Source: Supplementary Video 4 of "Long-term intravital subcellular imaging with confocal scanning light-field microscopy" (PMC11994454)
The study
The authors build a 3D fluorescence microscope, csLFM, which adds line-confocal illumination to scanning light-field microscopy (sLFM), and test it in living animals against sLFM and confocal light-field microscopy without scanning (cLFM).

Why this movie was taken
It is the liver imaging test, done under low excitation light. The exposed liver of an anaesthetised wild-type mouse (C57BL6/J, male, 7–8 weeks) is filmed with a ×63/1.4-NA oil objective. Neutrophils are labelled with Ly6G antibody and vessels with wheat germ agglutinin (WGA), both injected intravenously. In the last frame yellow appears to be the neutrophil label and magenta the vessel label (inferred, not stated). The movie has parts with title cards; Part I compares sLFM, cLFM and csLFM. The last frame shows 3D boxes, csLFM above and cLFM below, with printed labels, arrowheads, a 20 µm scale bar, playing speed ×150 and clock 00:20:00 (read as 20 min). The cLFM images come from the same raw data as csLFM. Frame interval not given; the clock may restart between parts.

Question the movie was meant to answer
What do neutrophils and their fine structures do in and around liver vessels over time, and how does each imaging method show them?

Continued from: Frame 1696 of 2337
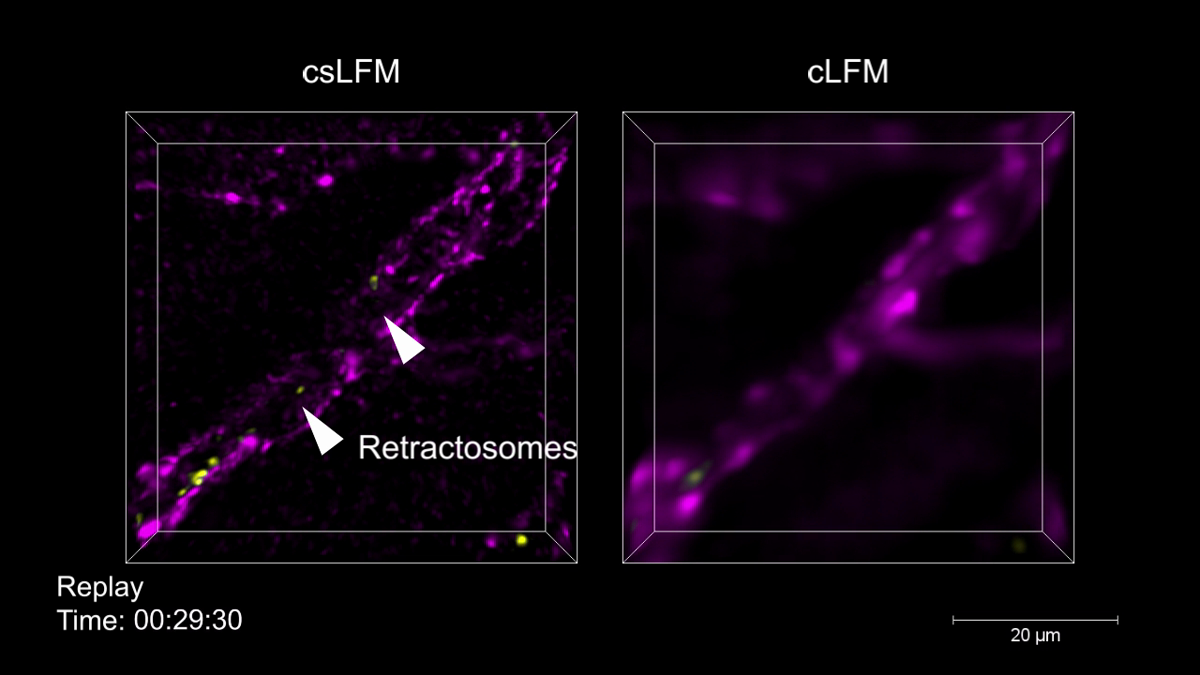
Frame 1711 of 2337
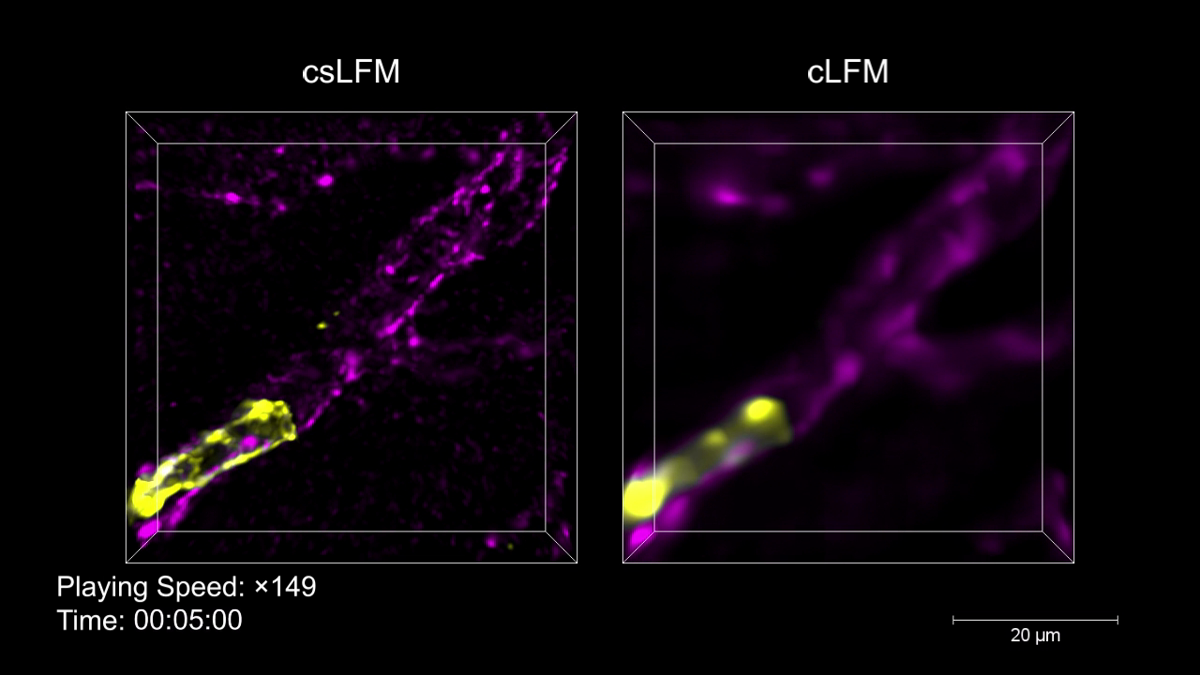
The neutrophil is starting to crawl again because the clock has gone back and the same passage is replaying; it has not returned to the vessel. Between 4:00 and 5:00 its blunt front advances about 2 µm and broadens across the sinusoid, probably as actin polymerises there and presses it against both walls. What its true rear does cannot be judged: the cell still reaches back beyond the imaged volume, so the bright, rounded end near the border is body being cut by that border, and more of the cell is entering. Rear adhesion and lengthening are therefore not yet shown. No tail or shed piece is visible within this stretch yet.

A WGA spot overlapping the cell stays in place as the front moves on, so it is more likely on the sinusoid wall than carried by the neutrophil.

The two Ly6G specks ahead also hold still, as attached material would. Neither is in the same place at 29:30, so the pieces marked then are either newly deposited or older specks displaced during the passage.

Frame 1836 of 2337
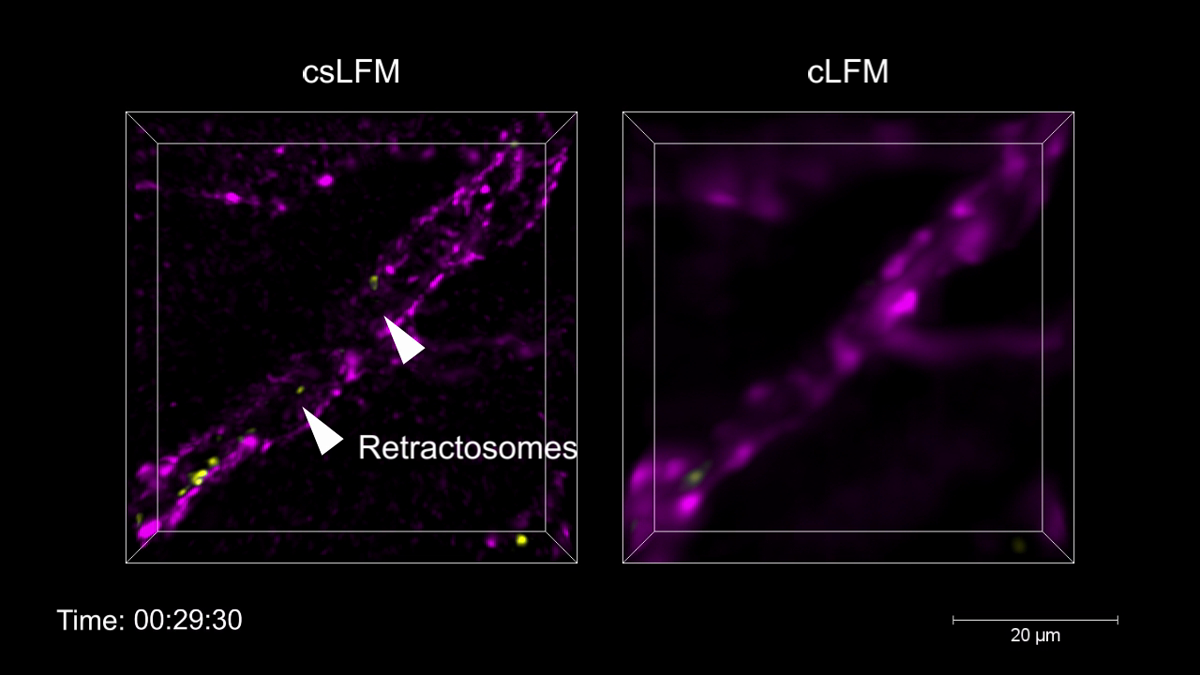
The neutrophil crawls out of this sinusoid and leaves membrane behind, in a replay that shows the order of shedding. The front is quickest from 3:30 to 7:30, about 5–6 µm/min, as the rear stretches into a continuous retraction fibre. It then nearly stops where the vessel branches, gaining only 3–4 µm by 11:30, perhaps while the cell chooses a route or frees its rear. By 13:00 the fibre is interrupted. From 11:30 to 21:00 the front averages about 3 µm/min, slipping back about 5 µm between 13:30 and 15:00. The narrow end of the body near the branch holds the same place from 13:00 to 17:00, so an adhesion there probably anchors the rear.

The older fibre does not simply retract: by 17:00 it has thinned into a faint beaded strand. From 21:30 to 29:30 the lower marked speck stays close to that strand's track, good evidence for a retractosome made by fibre breakup. The upper one ends about 3 µm away, so it moved or is a different piece.

At 23:00 Ly6G-positive membrane stretches from this vessel's far end into a neighbouring channel. By 25:00 a ruffled neutrophil with a short tail has gathered there, and it crawls away at about 7–8 µm/min, gone by 29:30. The strand makes it almost certainly the same cell, having turned a corner.

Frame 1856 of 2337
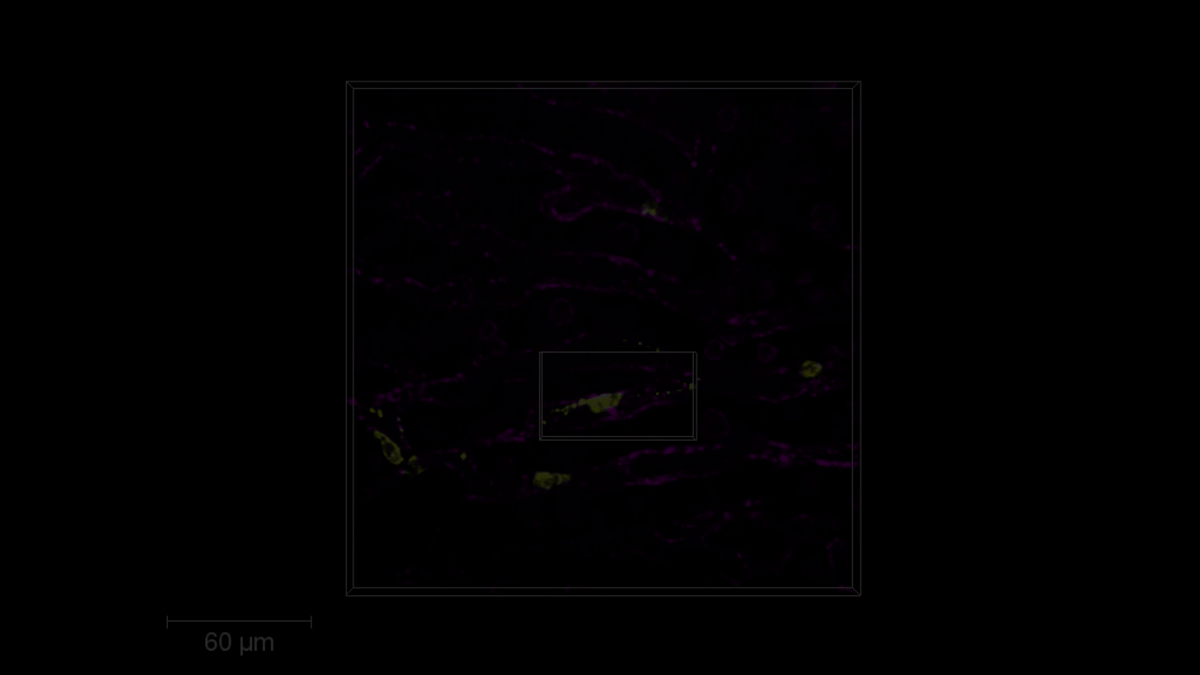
The view has moved to a liver field about 210 µm across, with no clock, so this is a new starting state and the previous neutrophil has not changed further. About five neutrophils are spread among the WGA-lined sinusoids, some compact and others stretched.

The boxed neutrophil has a body about 14 µm long, a narrow, irregular Ly6G-positive extension on one side, and on the other a row of small specks running about 30 µm along the sinusoid. Another row lies just outside the box, with no attached cell. Specks in file fit a broken retraction fibre better than random antibody aggregates, but the cell's direction, and so which side is its trail, needs motion to settle.

WGA also outlines rings about 9 µm across between sinusoids. They are probably hepatocyte nuclei, since WGA binds glycosylated nuclear-pore proteins. An intravenous lectin reaching them would suggest leaky, perhaps injured hepatocytes; other round structures remain possible.

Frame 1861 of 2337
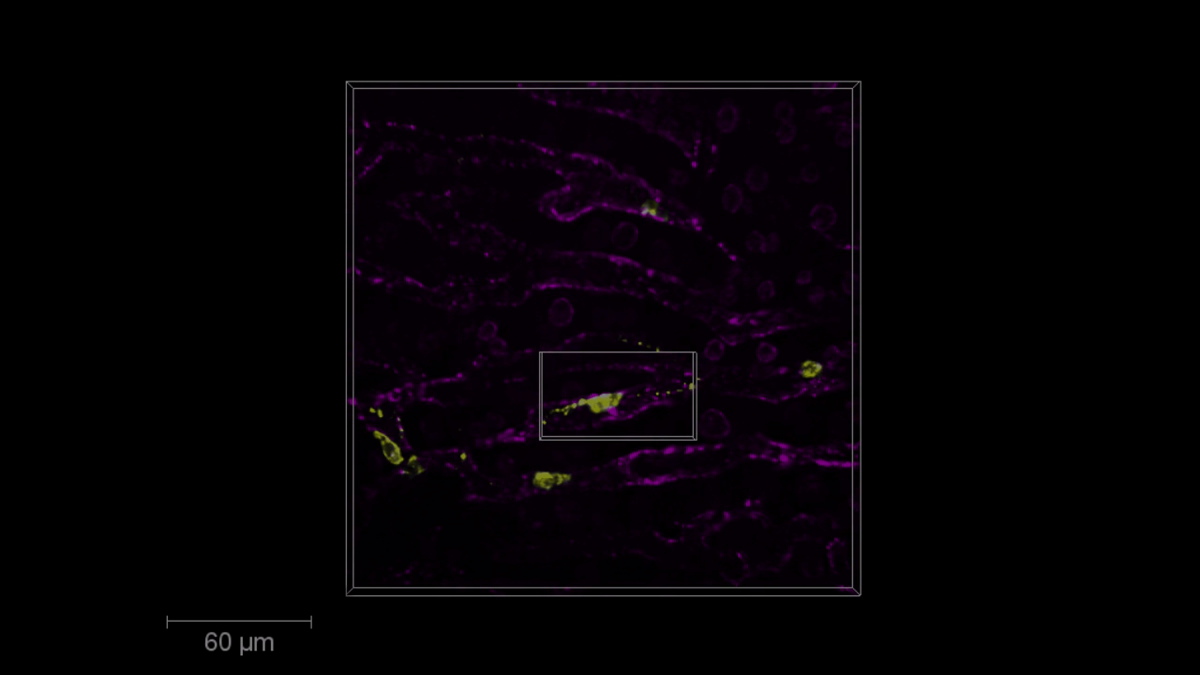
The neutrophils and sinusoids do not visibly change: the view only brightens into the same starting state, every cell and speck keeps its place, and no clock is running, so this cannot show arrest.

The boxed neutrophil's shape is easier to read. Its body ends broadly on the side facing the row of specks and narrows on the other into a beaded Ly6G-positive strand about 20 µm long. In the earlier crawl the blunt end led and the tail became beaded, so this cell probably travels toward the specks, with the strand as its retraction fibre. The specks ahead would then come from an earlier cell, or from this one if it has turned. Motion must decide.

The WGA rings vary from roughly 8 to 11 µm, and some lie in close pairs. That modestly favours hepatocyte nuclei, since many hepatocytes are binucleate or polyploid, but no cell borders are visible to confirm it.

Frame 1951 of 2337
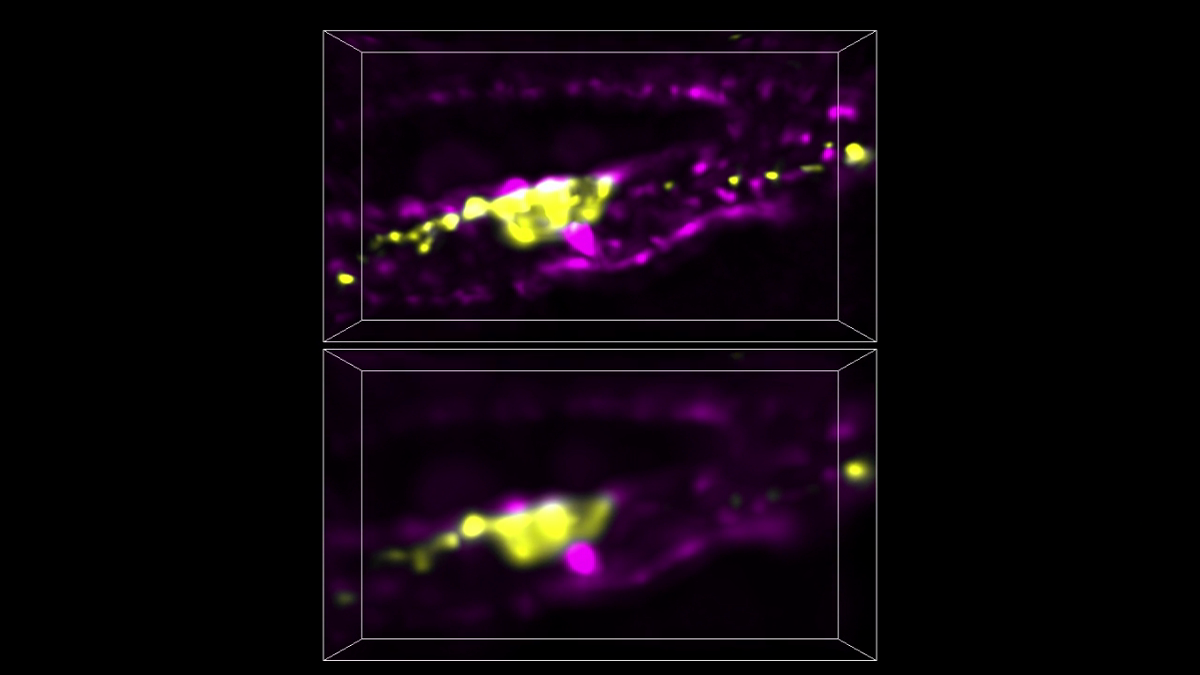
The neutrophil has not visibly moved: the view enlarges the boxed sinusoid, now with csLFM above cLFM and still no clock, so the direction of travel stays untested.

The enlargement shows how the cell is held. Its body, about 7 µm thick, lies against one wall of a wider channel, where Ly6G and WGA overlap, so it probably adheres to that side and does not simply plug the vessel. Some overlap could also be WGA on the neutrophil itself. A WGA-bright wedge of 3–4 µm touches its opposite side; endothelium, a Kupffer-cell process or clumped platelets are all possible.

The beads of the strand are largest beside the body and shrink outward, with the last one beyond a gap. A retraction fibre breaking up from its far end could look like this. Beads still attached could instead be migrasomes, so shape alone cannot make them retractosomes. A compact Ly6G piece of 2–3 µm lies at the far end of the row on the other side, well clear of the cell. cLFM keeps it and the large near beads but nearly loses the small specks between.

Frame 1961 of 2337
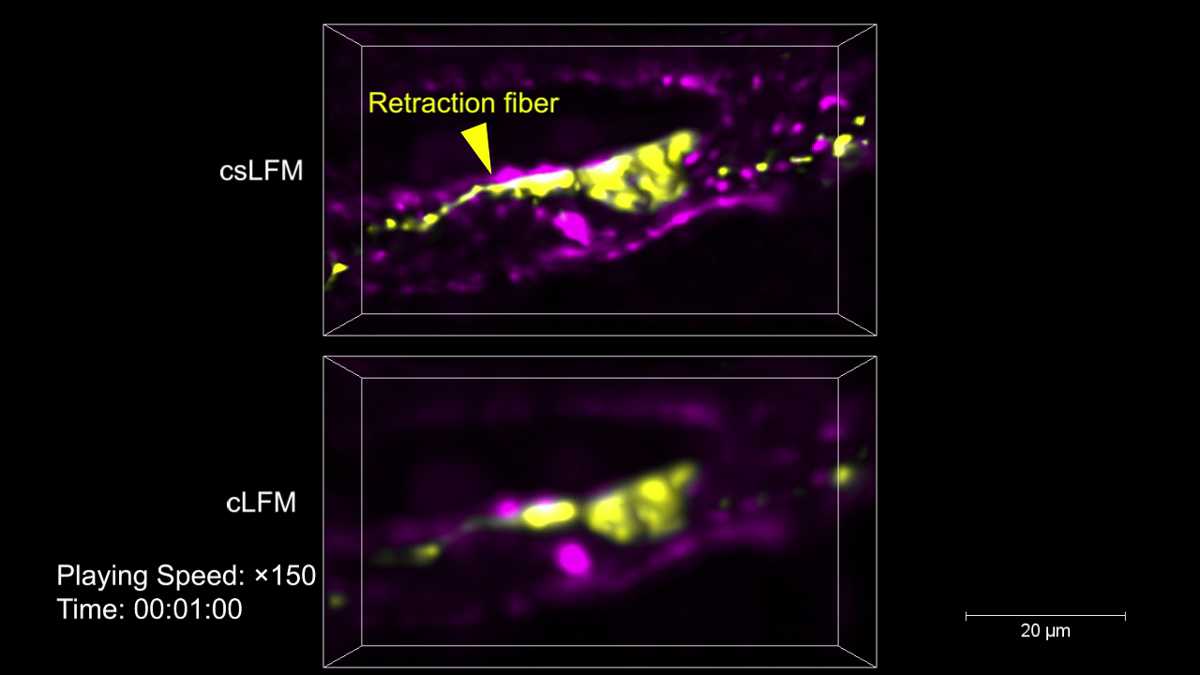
The neutrophil crawls toward the row of specks and stretches its rear into a retraction fibre, confirming the direction its shape suggested. From the starting view to the present one its front advances about 10–11 µm in three 30 s steps, roughly 7 µm/min (the printed clock can lag the picture by up to 30 s), and its body follows at a similar rate. More than half of the front's gain comes in the first step, so protrusion is uneven; the average is only a little above the fastest stretch of the earlier cell and compatible with adhesive crawling.

As the broad body moves on, a narrower segment about 12 µm long stays behind, joined by a thin neck and overlapping the WGA-stained wall. Adhesions there probably hold the rear while actomyosin pulls the body forward. Beyond it, the large beads nearest the body become a smooth, thin fibre. They were therefore probably attached membrane drawn out under tension, not released retractosomes. The farthest pieces barely move, as anchored or detached membrane would.

The WGA wedge also stays behind, so the neutrophil was not carrying it. The specks ahead predate the cell's arrival there and are not its present trail. cLFM nearly loses the fibre's thinnest part.

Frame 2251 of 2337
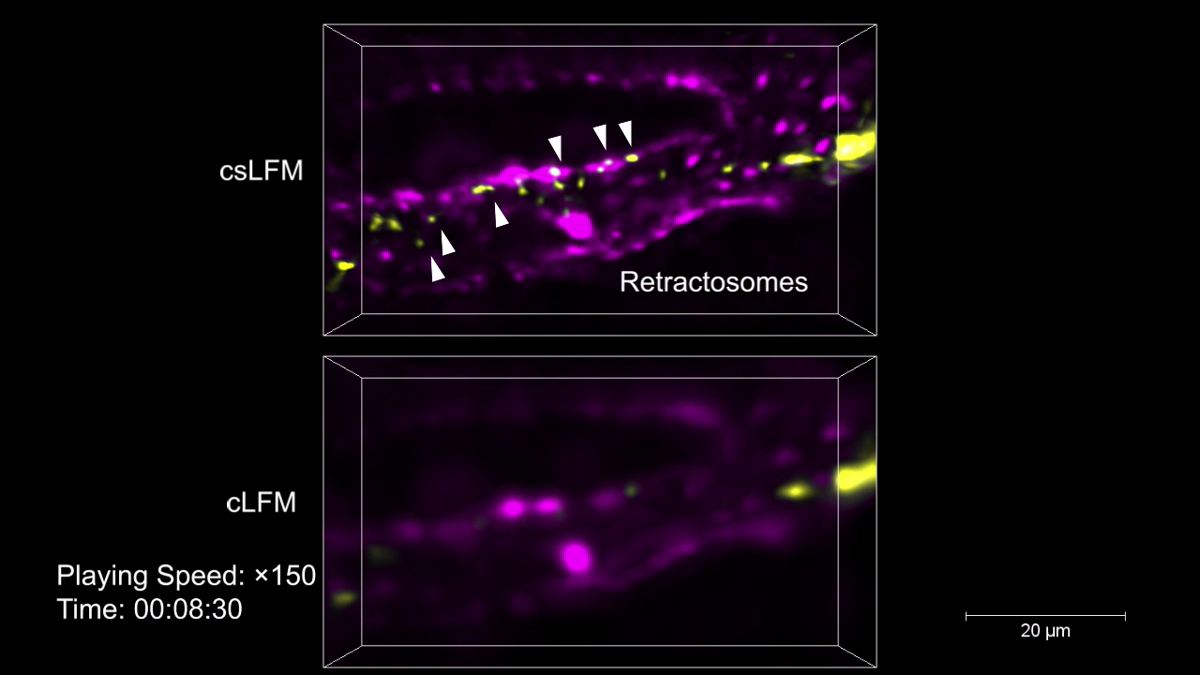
The neutrophil crawls out along this sinusoid while its retraction fibre breaks into fragments that stay behind; the current view is a replay, so the cell has not returned. Front and body average about 5 µm/min from 1:00 to 4:30, a little slower than at the start, and the rear then slows to about 4 µm/min. At 4:30 the cell broadens near the vessel's end and only a short fibre trails it, with beads already behind. Tension between the moving body and wall-held adhesions probably thinned and severed the fibre.

By 8:30 most of the body is beyond the boxed region, and six marked Ly6G specks, many near the WGA wall, follow the former fibre's track. Most keep their places through 14:30, as anchored retractosomes would. At 20:00 a string of specks remains, but some marked ones no longer match; vessel displacement, detachment or fading could explain this. cLFM loses most of them. Not every piece is new: the row ahead predated the passage, and three of its specks reappear within 1 µm of their 0:00 positions once the cell has crawled over them. In other settings neutrophil trails can guide leukocytes, but no such response is tested here.

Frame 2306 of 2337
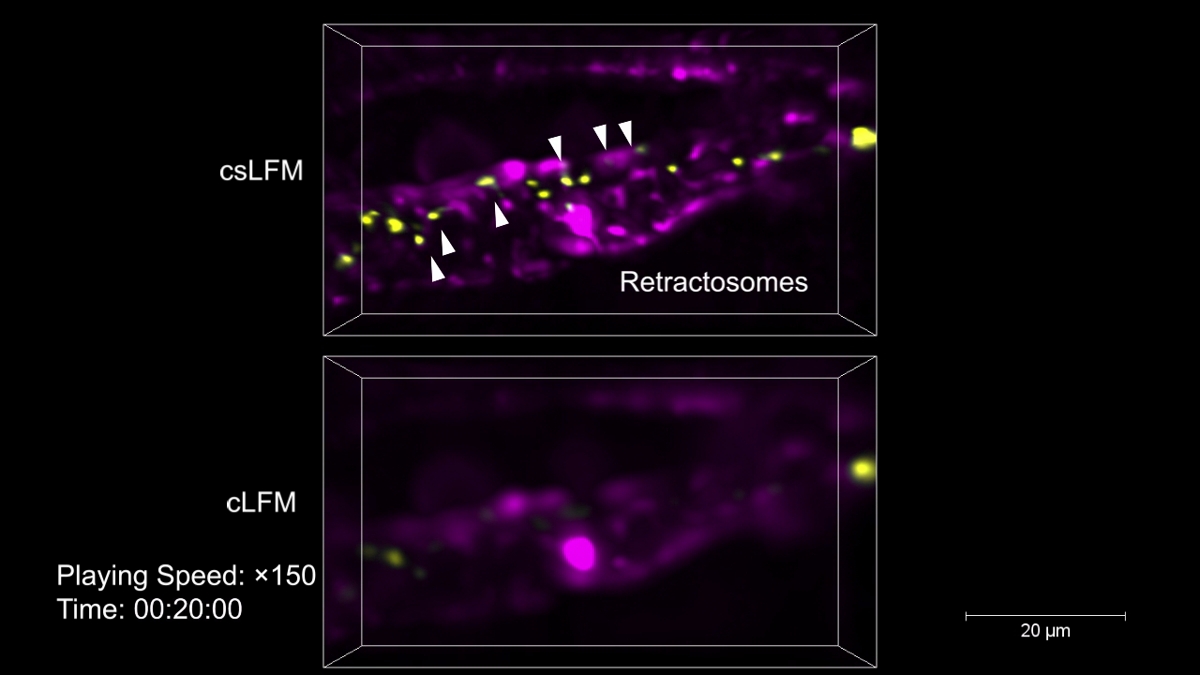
The neutrophil finishes leaving, and the sinusoid keeps separate membrane remnants, some from this cell and some older. Between 8:30 and 12:30 the Ly6G-positive body shrinks at the edge of the view. An elongated piece about 6 µm long behind it becomes thinner, then resolves into small beads by 15:00, as expected when a stretched membrane tube pinches and rounds up; an elongated speck already lay there at 0:00, so older membrane may be included. The compact 2–3 µm piece uncovered as the body leaves, still present at 20:00, is probably not a new fragment either: a similar piece occupied the same place before the cell arrived.

Three specks in the downstream file, also older than the passage, keep their spacing while shifting about 1 µm together with the WGA wedge. This makes vessel displacement a better explanation than detachment for most mismatched marks. Having kept their places while a neutrophil crawled over them, these remnants are held firmly, probably by adhesion to endothelium.

The wedge appears joined to the opposite wall and carries a faint Ly6G speck at its tip. That speck was there as soon as the cell drew away and does not clearly grow or enter the wedge, so it is more simply membrane left at a contact; Kupffer-cell capture is not shown.

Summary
Liver sinusoids are narrow, WGA-lined channels where neutrophils can adhere and crawl. Part I has no clock, but both main neutrophils lie a few micrometres farther on in successive recordings while small Ly6G spots stay put, so they were already creeping. The larger one is the cell of the first timed passage. Its blunt front leads at about 5–6 µm/min from 3:30 to 7:30, nearly stops at a branch until about 11:30, then averages 3 µm/min, far slower than free flow. Its rear stays held, probably by adhesions resisting actomyosin pull, and stretches into a tail at least 25 µm long by 11:30. The link is interrupted or too thin to see by 12:00–13:00, the older fibre is a beaded strand at 17:00, and fragments remain at 29:30. At 23:00 a Ly6G-positive strand joins the vessel's exit to a neighbouring channel, where the cell, almost certainly the same one, crawls away at 7–8 µm/min.

In a second field, another neutrophil advances at about 7 µm/min at first, then about 5 and later 4 µm/min. Its fibre shortens and breaks by 4:30, and most of the body has left the region by 8:30. Ly6G-positive specks persist along the sinusoid to 20:00, some shifting together with WGA-marked structures, as wall-held material would.

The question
The movie answers partly. It clearly shows neutrophils crawling inside sinusoids, drawing out fibres and leaving membrane behind (frames 1431–1836 and 1951–2306). Retractosome identity is supported by fibre turning into fragments within minutes; in other work migrasomes need hours (PMC11473597). But blur hides true size, and several specks predate the passage. Molecular cause and function are untested, and two cells cannot give a frequency.

The method comparison is clear for visible detail. csLFM removes sLFM background (frames 41–896), and resolves WGA beads and most small Ly6G specks that cLFM blurs or loses (frames 1186, 1696, 2306). The sLFM view was probably taken at another moment, so small differences in cell shape are not purely optical. sLFM is not shown for the timed shedding.

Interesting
1. The second neutrophil crawls along a row of Ly6G specks already there (frames 1861–1961), and three of them keep their places after it has passed over. An older trail might guide later cells; the specks' priority is clear, but guidance is speculative, since one channel could simply constrain both. Test: track many neutrophils at branches with and without trails, and block candidate chemoattractant receptors.

2. WGA outlines rings of 8–11 µm between sinusoids, some paired (frame 1861). They could be nuclear envelopes of leaky hepatocytes, suggesting surgical or local injury. I am moderately confident they are nuclei, less so of injury. Test: add a nuclear dye and a membrane-impermeant death dye, and vary the surgery.

3. A WGA-bright wedge carries a Ly6G speck at its tip from the moment the second cell draws away until the end (frames 1961–2306). It could be a Kupffer cell holding a remnant; confidence is low, because no uptake is seen over about 18 minutes, and endothelium or platelets touched by the passing cell would look the same. Test: label F4/80 or CLEC4F, add a lysosomal or pH-sensitive marker, and deplete Kupffer cells to see whether specks last longer.

